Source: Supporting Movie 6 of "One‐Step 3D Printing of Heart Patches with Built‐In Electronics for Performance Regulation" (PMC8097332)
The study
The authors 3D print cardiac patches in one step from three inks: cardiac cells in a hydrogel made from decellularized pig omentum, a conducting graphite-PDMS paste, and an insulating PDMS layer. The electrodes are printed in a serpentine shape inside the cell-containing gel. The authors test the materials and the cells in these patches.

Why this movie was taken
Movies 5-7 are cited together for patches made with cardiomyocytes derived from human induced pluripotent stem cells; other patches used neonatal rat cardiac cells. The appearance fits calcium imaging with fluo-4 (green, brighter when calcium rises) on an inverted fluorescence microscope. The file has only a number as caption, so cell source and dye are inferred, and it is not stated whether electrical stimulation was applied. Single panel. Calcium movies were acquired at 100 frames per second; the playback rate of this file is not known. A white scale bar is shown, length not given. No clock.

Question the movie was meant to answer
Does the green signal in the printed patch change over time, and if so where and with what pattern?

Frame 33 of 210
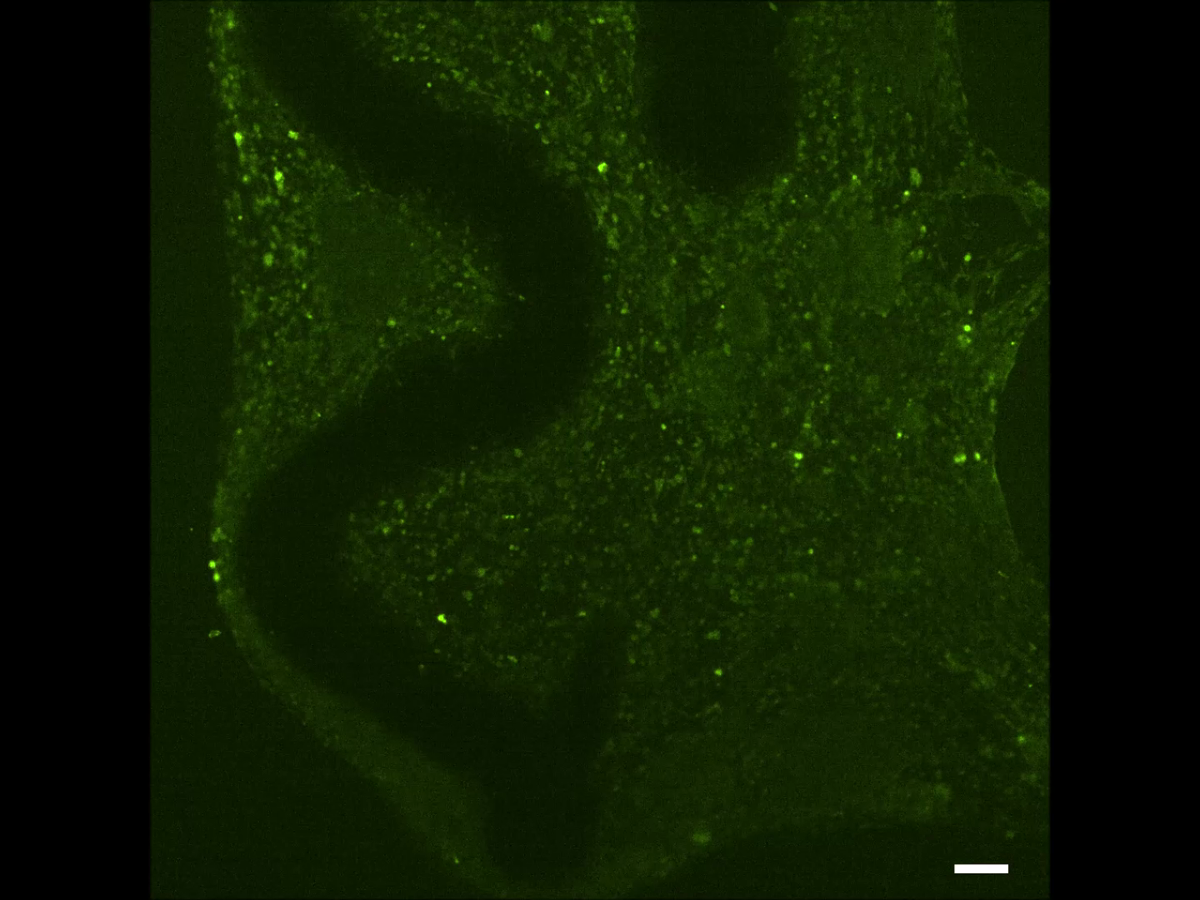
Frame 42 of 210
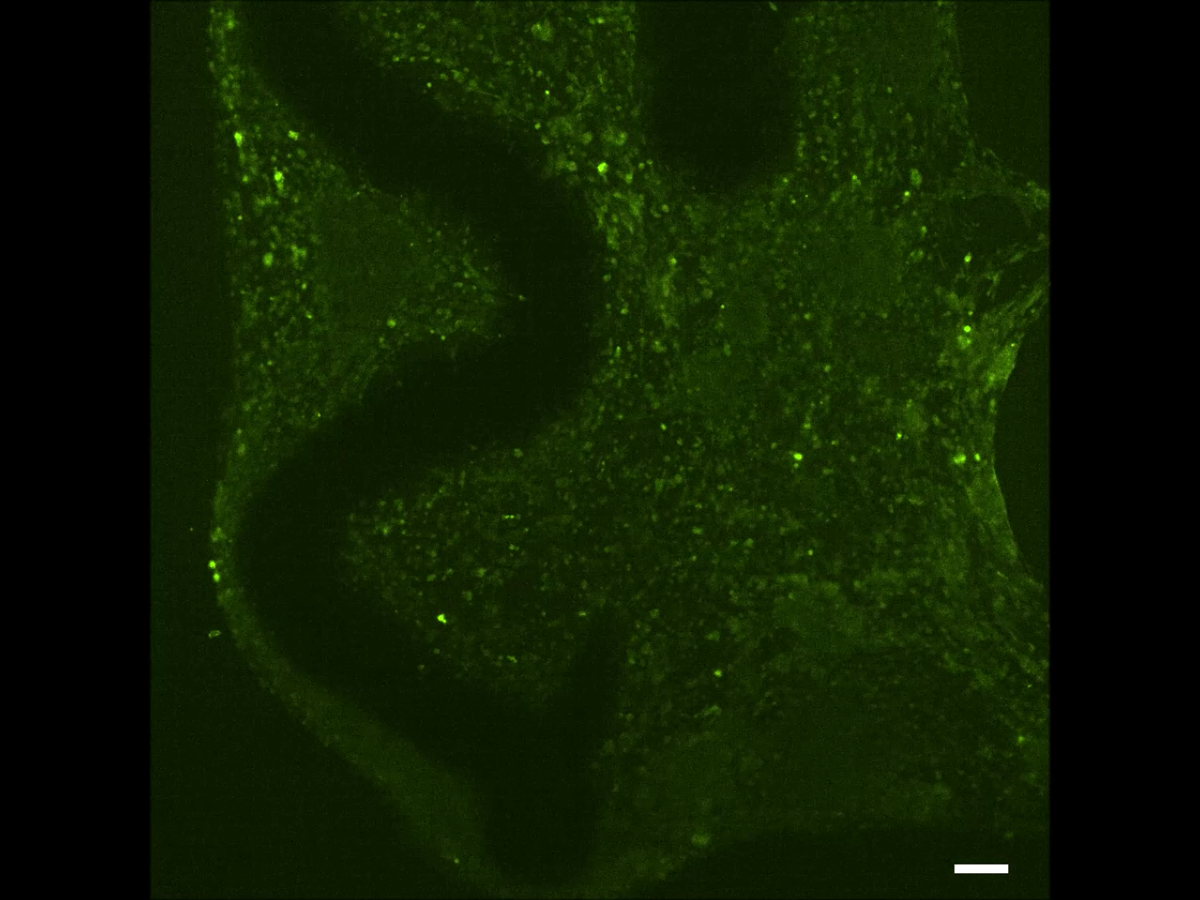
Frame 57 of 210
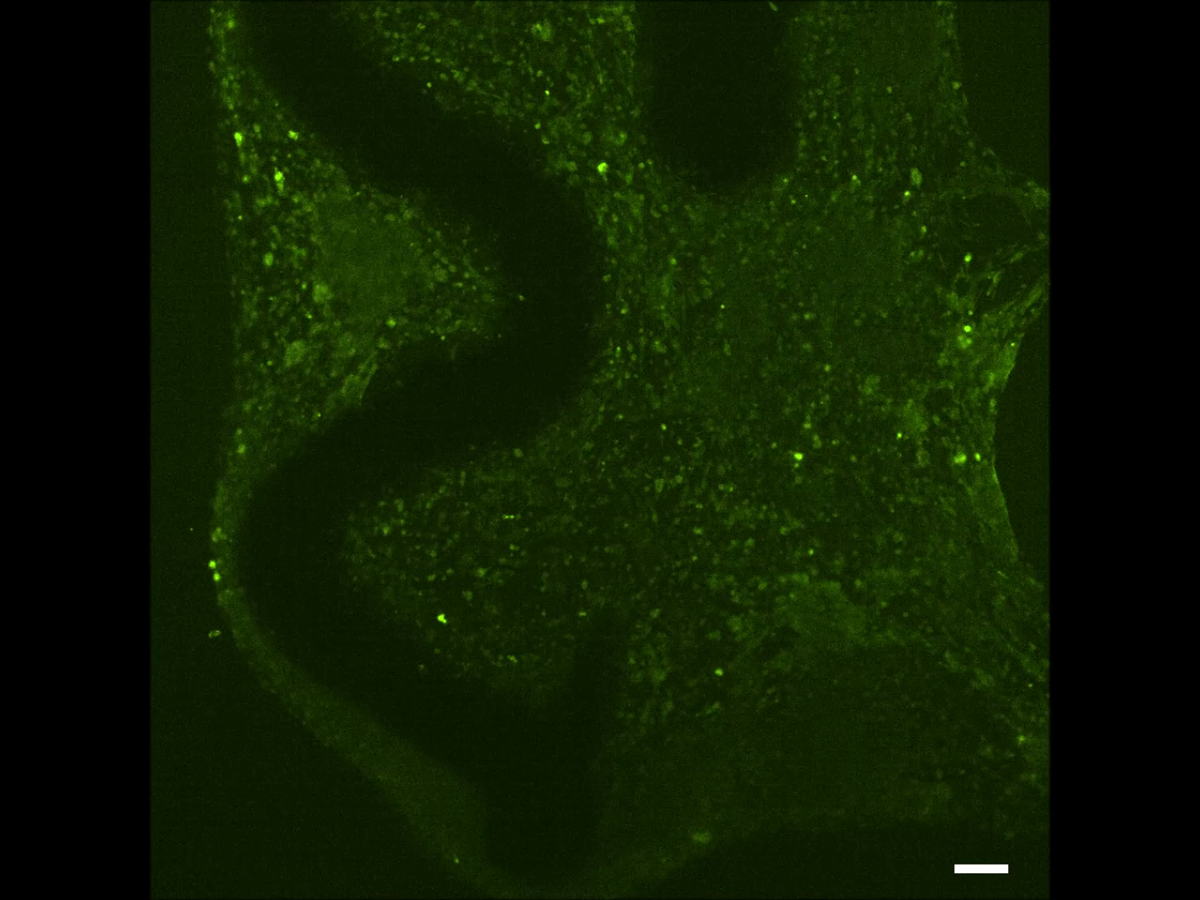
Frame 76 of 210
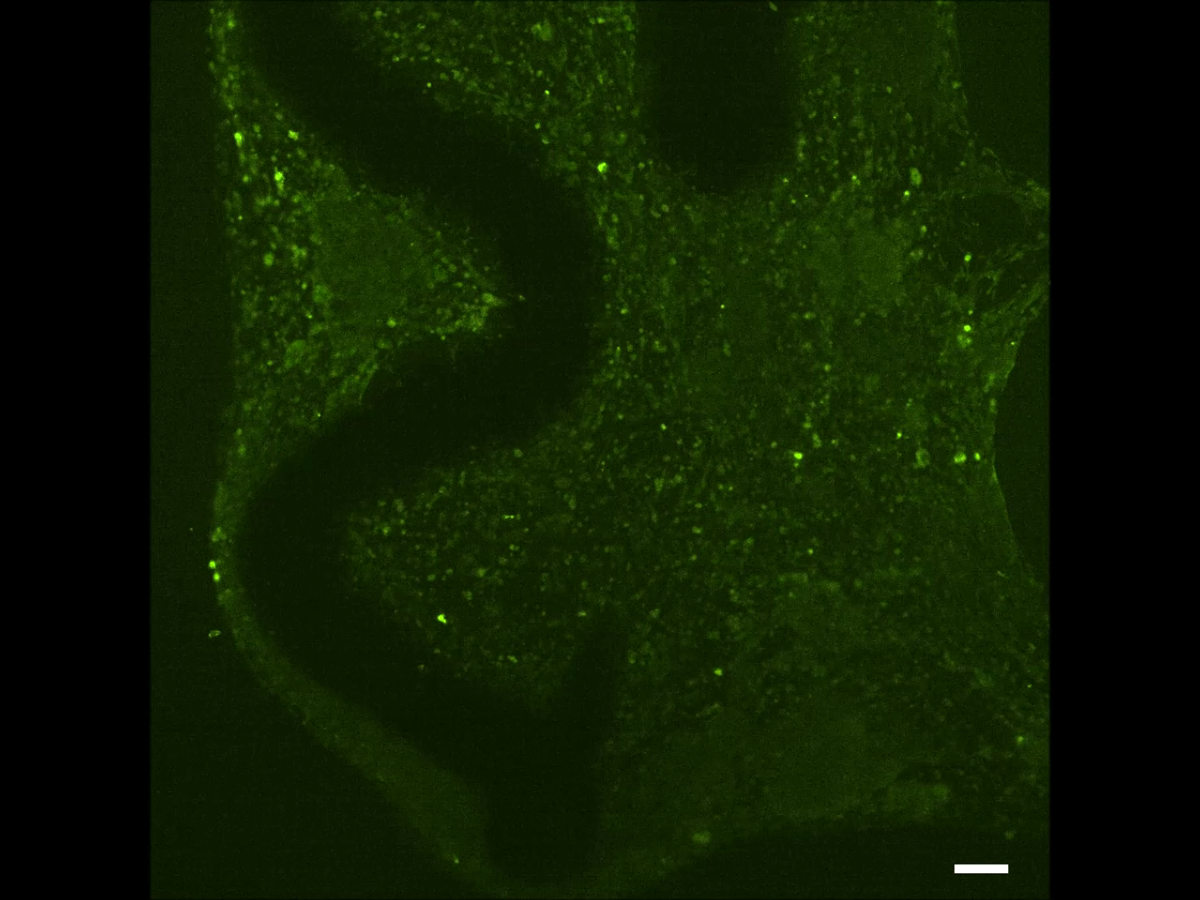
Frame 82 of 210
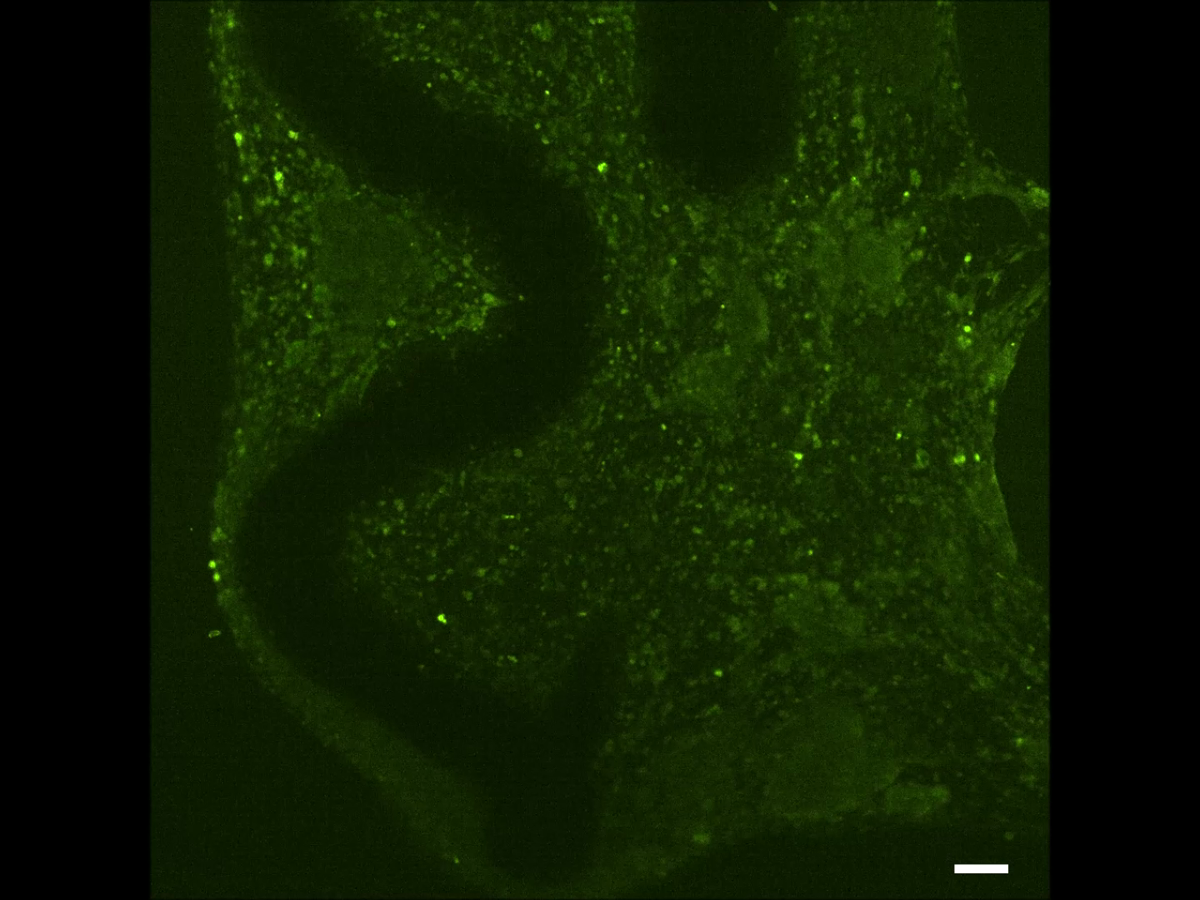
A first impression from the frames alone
One recovery rule may explain which small triggers recruit their larger neighbours. Using the onsets in the notes, strand firings about 17-19 frames after an edge beat go unanswered (near 52, 99, 145, 192). Those about 41-42 frames after one (near 76, 122, 169) are followed by an edge beat. At an unrelated site, gap-cell firings about 25-27 frames after a strip beat fail (near 63, 198), while those about 34 or more frames after one succeed (near 138, 169). Recovery-dependent capture is well established in cardiac tissue. My inference is that both followers need roughly 30 frames of rest, so the strand-edge 2:1 rhythm and the irregular gap-strip coupling would share a cause. Most triggers are small relative to their follower, so source-sink mismatch could add to refractoriness.

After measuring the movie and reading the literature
Small beating cells drive neighbours, with skipped beats
In one printed human heart patch, a small fast-beating group of cells is followed by a larger neighbour on every second beat, and a second small group is followed only when its neighbour has rested slightly longer, but the two pairs do not demonstrably share one recovery time.

Pacing, ablation and voltage tests cannot be run on these files, so the cause of block is inferred from timing in one patch. What is seen is spontaneous calcium beating in a printed human iPSC heart patch whose regions keep different rhythms.

The strand-edge pair is solid. The strand fires nine times, about every 23.2 frames. A near patch follows 9 of 9 beats; a patch about 70 um nearer the edge follows 4 of 9 and precedes the edge in 4 of 4. Locking of the far patch to the strand is beyond chance (p<0.0001), although the edge alone is borderline (p=0.05) and one of its four beats coincides with another wave. Movie 7 is the same field at 2.5 times magnification, and there the next patch and edge again answer every second beat (p 0.005 and 0.007). This is stable 2:1 block in two recordings of one sample.

The gap-strip pair is weaker and its numbers needed correction. Three failures fall at 28.1-28.4 frames after the strip's last beat; three captures at 29.5, 30.2 and 51.3. The order survives every onset setting, but the groups differ by about one frame, and one capture depends on a beat cut off at the file start. A three-three split arises by chance 1 time in 20. Delay grows from 1.9 frames after long recovery to about 4 after short recovery. One run, from frame 136, goes capture, slower capture, failure, as in Wenckebach block; the failure at 112.5 does not fit that sequence. Gap signal is slightly lower early in failed beats, so a weaker trigger is not excluded.

Recovery-dependent block is therefore the best reading for both pairs, more securely for the strand. A shared value near 30 frames is not supported. Strand-edge only brackets its limit between about 21 and 40. A third follower, an aggregate measured in matched regions, failed at 42.5 frames from the edge side, was followed by beats at 42.7 and 44.2, yet fired 34.7 frames after its last beat when a wave came from the lower lobe. Limits appear local and perhaps route-dependent. Entrainment of a beating follower remains open; driven iPSC spheroids show similar locking.

A tentative lead is that the gap cells fire again sooner after failure (21.4, 23.3) than after capture (28-32). It rests on two intervals, one perhaps reset from outside, and the strand shows no such effect.

The paper does not report this; Fig. S7c plots unequal rhythms from Movie 7 without comment. The physiology is textbook. What is left as new is its location at two junctions within one printed patch.

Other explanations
1. Independent pacemakers with chance timing. Strand-edge: against it, far patch p<0.0001 in Movie 6 and p=0.005 in Movie 7; for it, the Movie 6 edge alone is p=0.05. Under 5%. Gap-strip: separation of 3 from 3 is 1 in 20, the delay trend argues against chance; about 20%.
2. Followers are oscillators that are entrained, not simply refractory. For: human iPSC heart spheroids show 2:1 and other locking from phase resetting (PMC12900431). Calcium alone cannot separate the two; about 30%, overlapping with the best explanation.
3. Source-sink mismatch. It suits small triggers and large followers, and the route difference at the aggregate fits it; untested. As contributor 60%, as sole cause under 10% because the same trigger alternately succeeds and fails.
4. Weaker trigger on failed gap beats. Peak gap signal is lower on 3 of 3 failures (5.7-6.5 against 8.2-8.8). At 3 frames after onset the whole gap is slightly lower too (5.1-5.6 against 5.8-6.4), while its left part, away from the strip, overlaps (3.9-4.3 against 3.7-4.5). A slightly weaker trigger is not excluded; about 20%.
5. Light bleed or compression. Cannot explain beat times; bleed may explain part of the gap amplitude difference. Under 5% for the timing.
6. Electrical pacing. Caption says spontaneous contractions and regions differ in rhythm; under 3%.

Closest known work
Nearest opened: PMC12900431, human iPSC heart spheroids driven by light-responsive spheroids, N:M locking including 2:1 explained by phase resetting. Same: human iPSC heart cells, skipped-beat ratios. Differs: imposed stimulation and voltage imaging. 
PMC10154624 (opened): rabbit AV node mapping, Wenckebach delays and 2:1 block at located sites, attributed to refractoriness. Differs: whole heart, paced.
PMC6864514 (opened): pacemaker spheroids driving rat heart monolayers, success depending on source-sink geometry. Differs: fraction of source-led beats; no recovery-time rule in the passages I read.
PMC4935945 (not opened, abstract opening only): dynamical Wenckebach block and waveblock at heterogeneities, from APD restitution.
Left as new: the location, within one printed iPSC patch, of a stable 2:1 junction and a second junction with recovery-ordered failures. 10 searches of the open literature found no such description; that is not proof of absence.

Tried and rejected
Chance alignment of strand and far patch: rejected. The first reader's recovery values for the gap: replaced by 28.1-28.4 (fail) and 29.5, 30.2, 51.3 (capture). Gap beat 84 as a capture: rejected, the lower strip fired first. One limit near 30 frames for all followers: not supported, the aggregate fails at 42.5 from the edge side. My earlier comparison of 44.6 against 38.3 for that aggregate used unmatched regions; matched regions give edge-side failure at 42.5, captures at 42.7 and 44.2, and a lower-lobe capture at 34.7. Wenckebach at all gap failures: narrowed to one complete run. Repeated or spliced frames: no sign. 100 frames/s as file rate: unlikely, Fig. S7c implies about 30. Regression of gap on strip signal could not separate bleed from a true amplitude change.

